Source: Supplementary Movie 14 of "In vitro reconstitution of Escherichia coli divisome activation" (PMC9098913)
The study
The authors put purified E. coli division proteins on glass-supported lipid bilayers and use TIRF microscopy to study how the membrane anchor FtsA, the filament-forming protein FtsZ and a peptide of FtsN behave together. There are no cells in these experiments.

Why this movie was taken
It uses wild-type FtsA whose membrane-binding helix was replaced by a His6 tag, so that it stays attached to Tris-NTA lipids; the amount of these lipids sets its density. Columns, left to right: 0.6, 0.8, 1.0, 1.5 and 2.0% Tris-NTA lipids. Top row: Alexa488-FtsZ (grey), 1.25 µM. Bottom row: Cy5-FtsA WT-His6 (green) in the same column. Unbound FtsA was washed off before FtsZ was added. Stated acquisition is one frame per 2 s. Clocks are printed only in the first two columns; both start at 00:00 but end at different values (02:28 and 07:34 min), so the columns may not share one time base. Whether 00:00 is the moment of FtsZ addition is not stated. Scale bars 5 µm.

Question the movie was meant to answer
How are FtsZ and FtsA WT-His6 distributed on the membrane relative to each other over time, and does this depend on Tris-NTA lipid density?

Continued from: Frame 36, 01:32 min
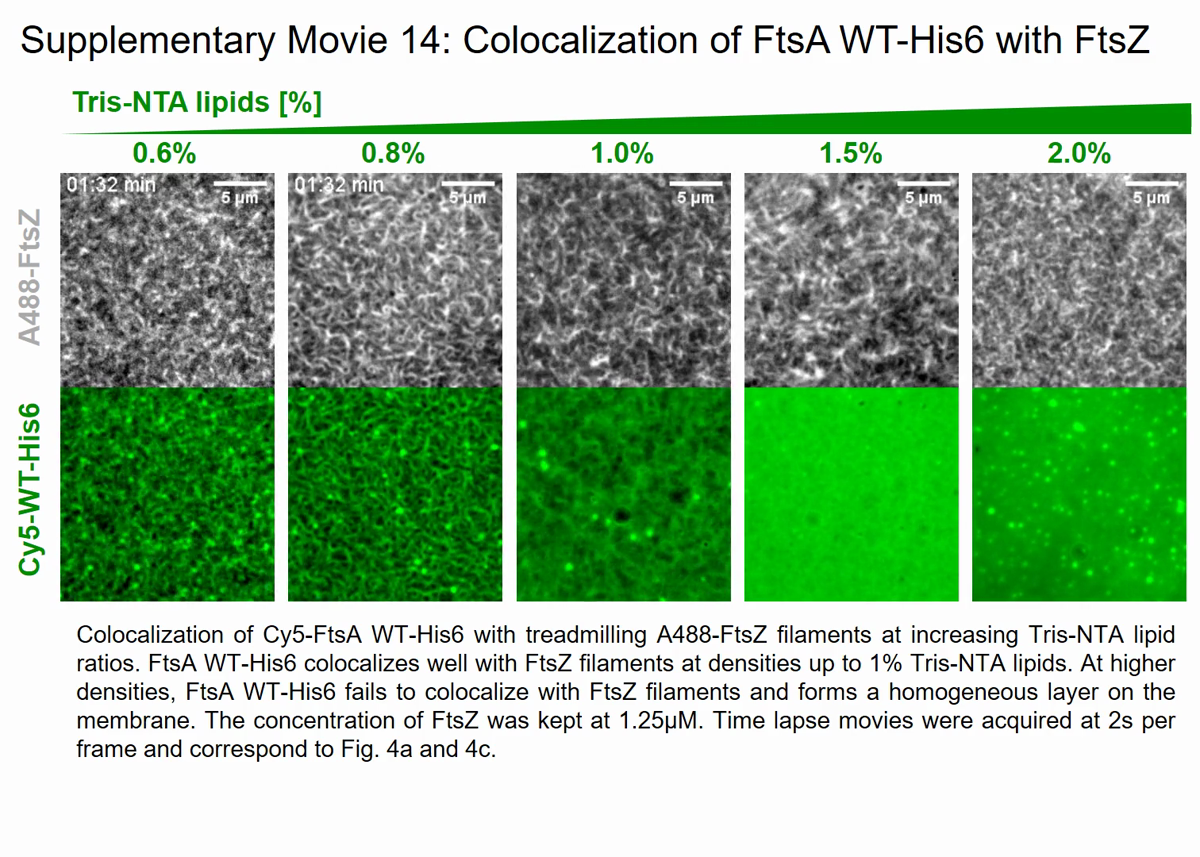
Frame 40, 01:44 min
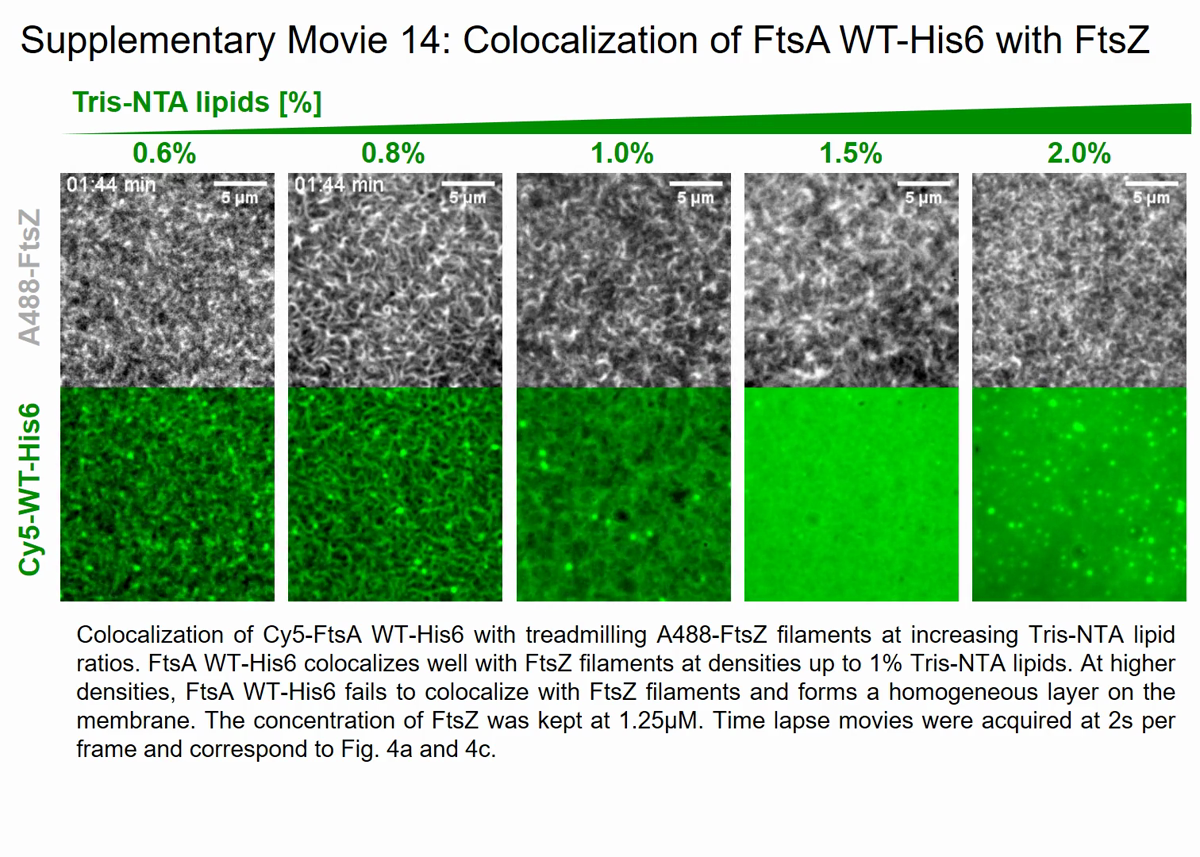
FtsZ at 0.8% again resolves into a sharply defined web of curved strands, as its signal between strands falls steadily over these 12 s. The strands themselves mostly stay in place, and a similar rise and fall occurred around 00:22 to 01:02, so this is probably a recurring shift in unresolved filaments, focus or background rather than maturation of the mesh. FtsA keeps its thread-like network along the strands and its fixed spots throughout, as if the anchor pattern is set by the membrane-bound strands and not by the FtsZ haze. A star-shaped FtsZ junction reaches its brightest here, and it sits on one of the fixed FtsA spots. Several filaments probably converge on that clump of anchors, which would hold their meeting point in place while the outer strands change.

At 0.6%, FtsZ spreads from coarse clumps into a finer, more even mesh, while FtsA stays aligned with it.

At 1.0%, the FtsZ cluster near the lower edge has dispersed, so it was transient, while both FtsA-poor patches stay put. FtsZ remodels at 1.5 and 2.0% without visibly patterning FtsA.

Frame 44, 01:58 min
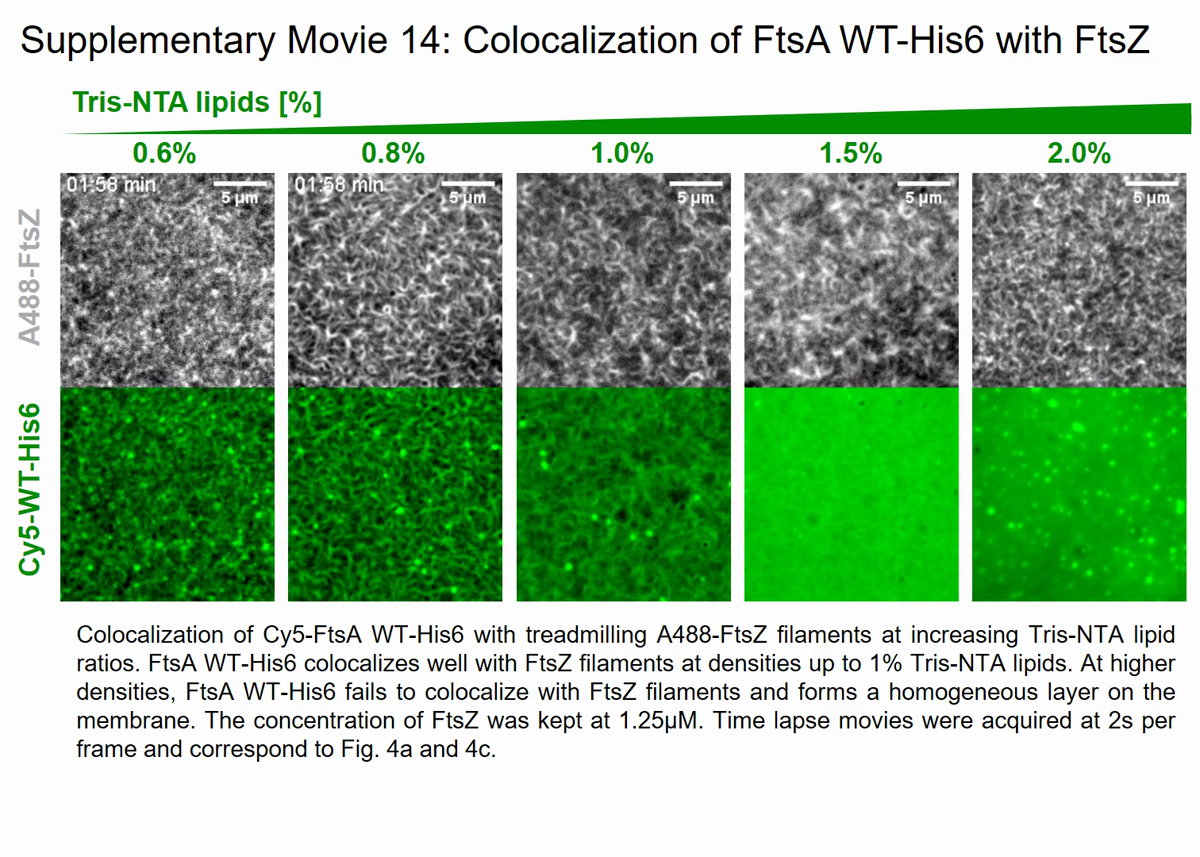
FtsZ at 2.0% resolves from a hazy, fine mesh into distinct, short curved strands, some almost closed into loops. The strands emerge progressively as the signal between them falls, and coverage persists. Filaments may be associating sideways or unresolved ones depolymerizing, though focus could contribute. The fine mesh I described there at the start therefore wasn't a fixed property of this density.

FtsA beneath keeps its even layer and stationary spots. Those spots stay well defined throughout, so blur alone probably doesn't hide an FtsA network. This is the clearest sign yet that dense FtsA stays unpatterned even under well-resolved FtsZ strands, probably because anchors greatly outnumber filament binding sites or cannot rearrange.

At 1.5%, FtsZ forms a longer diagonal strand while a bright cluster near the lower edge lasts most of the interval, again over uniform FtsA. At 0.6 to 1.0%, FtsZ keeps remodelling and FtsA stays reticular, with no lasting trend.

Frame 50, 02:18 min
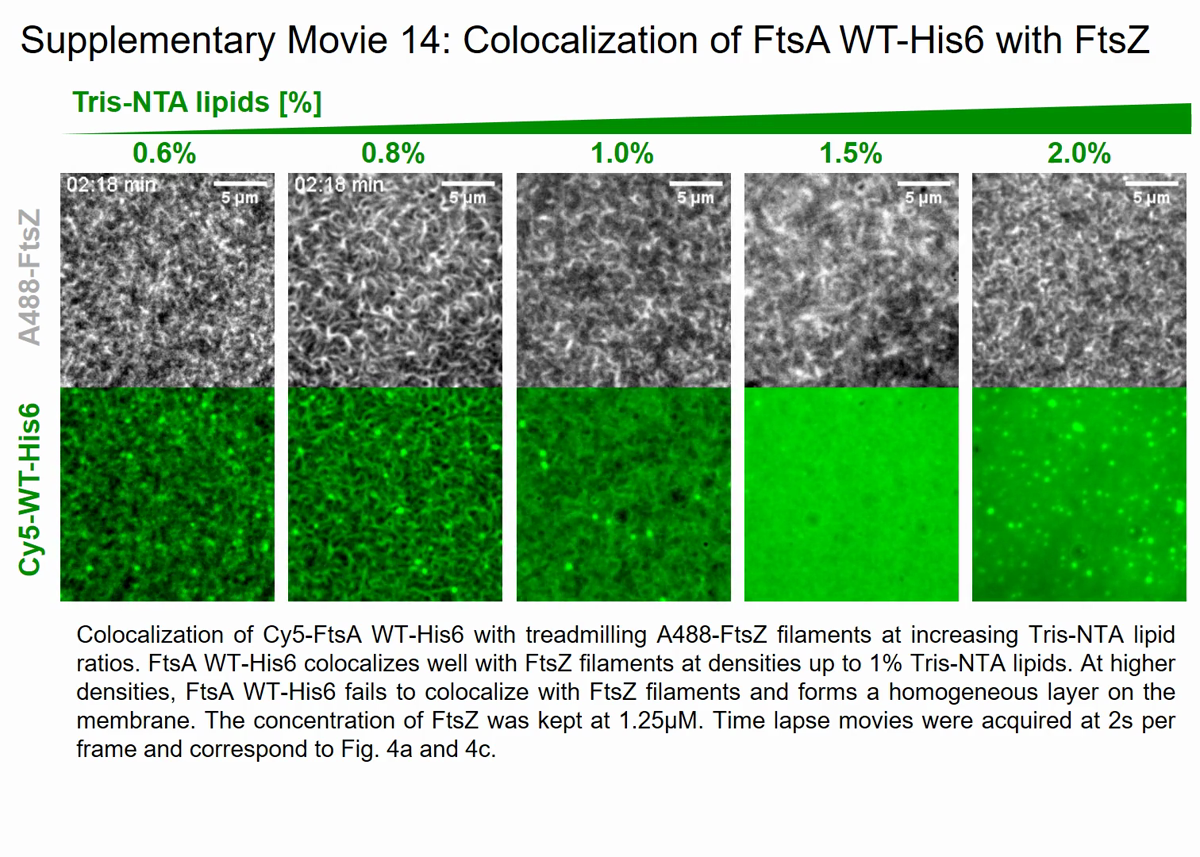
FtsZ keeps turning over at roughly constant coverage, and the mesh's apparent fineness again fluctuates rather than maturing. At 2.0%, the distinct strands I noted at 01:58 soften back into a hazier mesh, so their emergence was temporary; shifting numbers of unresolved filaments or focus could explain it. FtsA's even layer and fixed spots don't change. At 0.6%, FtsZ becomes blotchier and then fine-grained again, while FtsA stays aligned with it, without a lasting trend.

At 0.8%, FtsZ's web holds its curved form, and most strands keep their places over these 20 s. A small bright FtsZ loop beside the stationary FtsZ-free point lasts throughout and is at its clearest at the end. FtsA lies along the FtsZ strands more closely than at any earlier time, consistent with recapture by a slowly changing web.

At 1.0%, FtsA remains reticular and both FtsA-poor patches keep their places and depth, while most of FtsZ's pattern is redrawn.

At 1.5%, FtsZ has become progressively hazier and sparser in one corner since the start, while FtsA beneath is as even there as before, so local anchor density alone probably doesn't set filament density; uneven focus or illumination could add to the contrast.

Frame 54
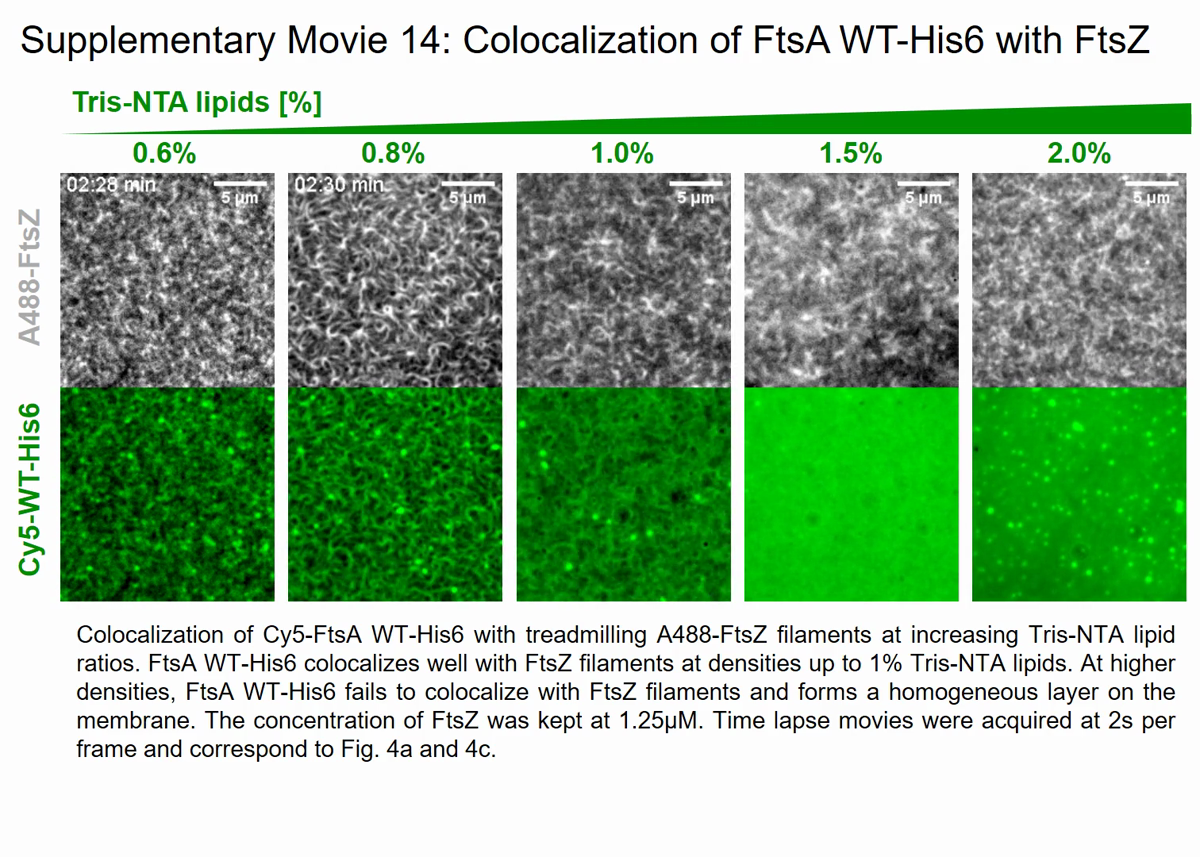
At 2.0%, FtsZ is reorganizing from a fine, grainy mesh into a coarser web with longer strands. By the end, a bright cluster with a strand running from it has formed in the upper part of the field and lasts several seconds. Filaments probably lengthen or associate sideways there. FtsA beneath keeps its even layer, fixed spots and small stationary dark points, so even this bundling gathers no visible excess of anchors.

At 1.0%, FtsZ builds a bright, branched cluster late in the interval, while FtsA stays reticular without an equally bright match. One FtsA-poor patch partly lightens while the other stays dark. A focus change should affect both alike, so some FtsA may be entering the first.

At 0.8%, FtsZ's curved strands sharpen again over thread-like FtsA that follows them. At 1.5%, FtsZ grows hazier above nearly even FtsA, and its sparse corner persists.

At 0.6%, the recording stops at 02:28. Both proteins are sparse in the same small area near the lower edge, which fits co-assembly or a shared membrane defect. From here, that panel's stillness says nothing about turnover.

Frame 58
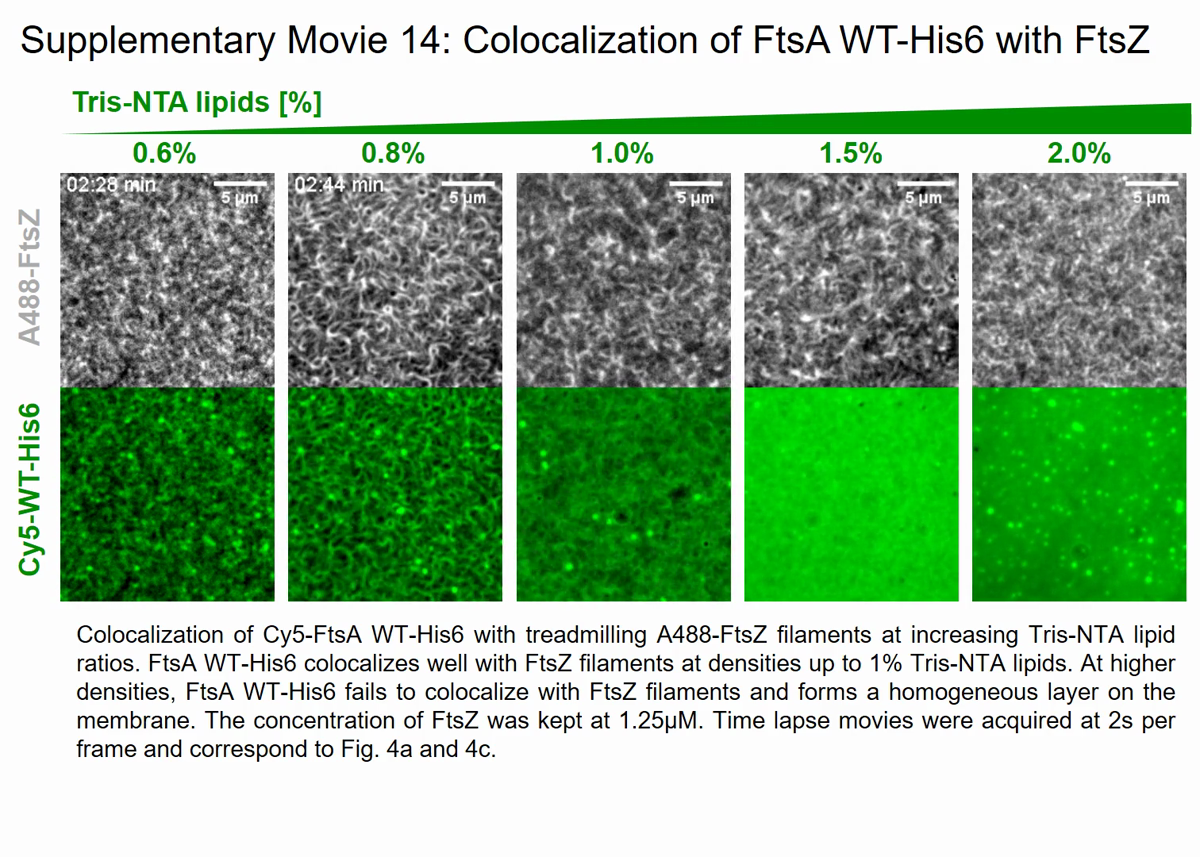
At 1.5%, FtsZ now shows a dense web of thin, curved filaments with several small loops, where it looked cloudy at 02:30. Most of the change is complete by 02:38, and fine strands become visible even in the sparse corner. FtsA's broad, soft dark dots fade at the same time while tiny sharp specks appear, so refocusing probably explains much of this, and some of the thick bundles and clusters seen just before may have been blurred groups of filaments.

The sharper view also refines the main result. FtsA still looks even to the eye, but its faint texture strengthens and weakly follows the FtsZ strands, with an amplitude of only about 1% of the layer against roughly 15% at 0.6 and 0.8%. Filaments at this density therefore gather very little extra FtsA rather than none. Excess anchors or restricted rearrangement remain possible causes.

At 2.0%, FtsZ loses its bright cluster and returns to a finer mesh, so that bundling was temporary; FtsA's spots stay fixed. At 1.0%, FtsZ's branched cluster largely persists over reticular FtsA. At 0.8%, both proteins mostly keep their strands, with FtsA aligned to FtsZ.

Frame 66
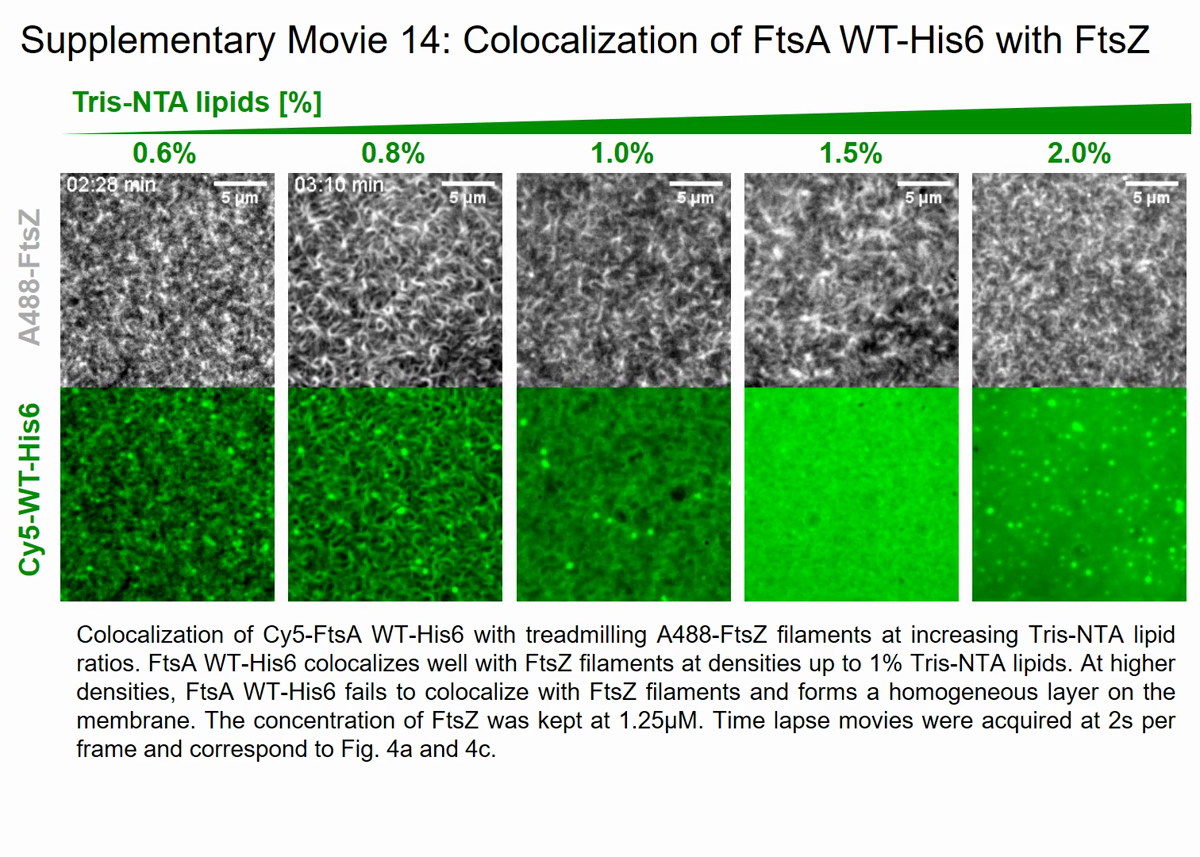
FtsZ at 1.5% keeps its newly resolved web, with thin strands merging into somewhat broader ones across the upper field and the sparse corner holding steady, no emptier than at 02:44. FtsA beneath that corner is nearly as even as elsewhere, so anchor shortage probably isn't what thins the filaments. FtsA's faint texture follows the FtsZ strands a little better than before, and matches the current strands rather than those of the first minute, so even this dense layer is slightly rearranged by filaments. The small FtsZ ring near the edge stays put while filaments around it change, which still fits a membrane defect.

At 1.0%, FtsZ's branched cluster breaks up within about 10 s, leaving a more even mesh of short, curved strands. FtsA stays reticular around the two fixed FtsA-poor patches; it softens at 02:54 and sharpens again by the end, probably with focus.

At 2.0%, FtsZ resolves again into short, curved strands over even FtsA with fixed spots, another fluctuation without anchor patterning. At 0.8%, FtsZ keeps most of its curved strands for these 26 s, with thread-like FtsA along them; near the lower edge one strand has curled into a hook.

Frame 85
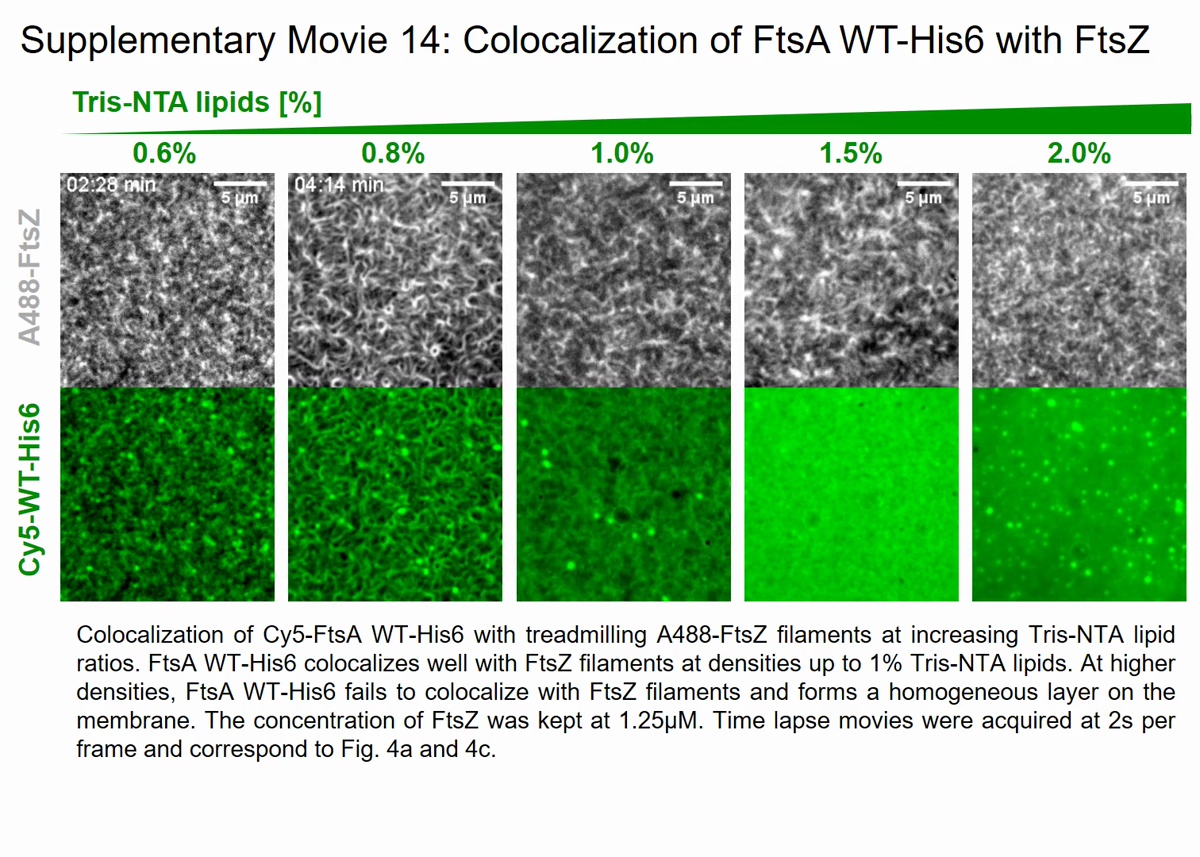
FtsZ at 0.8% is closing a hook near the lower edge into a small, bright ring about half a micrometre across, complete by about 03:45 and still there at 04:14. Much of the surrounding web also keeps its layout over this minute, so the ring is the most stable part of a slowly changing mesh. Its subunits could be circulating around a closed loop, or filaments could keep wrapping a fixed obstacle or defect; the movie can't separate these. In a similar reconstitution without the crosslinker ZapA, ring-like FtsZ structures formed only transiently (PMC6917738), so this persistence is notable. FtsA remains thread-like along the strands and traces the same hook and ring, consistent with recapture.

At 1.0%, FtsZ swaps its fine mesh for longer strands by the end. FtsA stays reticular, but a third dark patch becomes evident by 04:04 and persists. This late appearance suggests local FtsA loss or a new membrane defect, although changing contrast could have revealed an older one.

At 1.5%, both proteins stop changing just after 03:10, so that recording has ended. At 2.0%, FtsZ softens and reorganizes again over even FtsA with fixed spots.

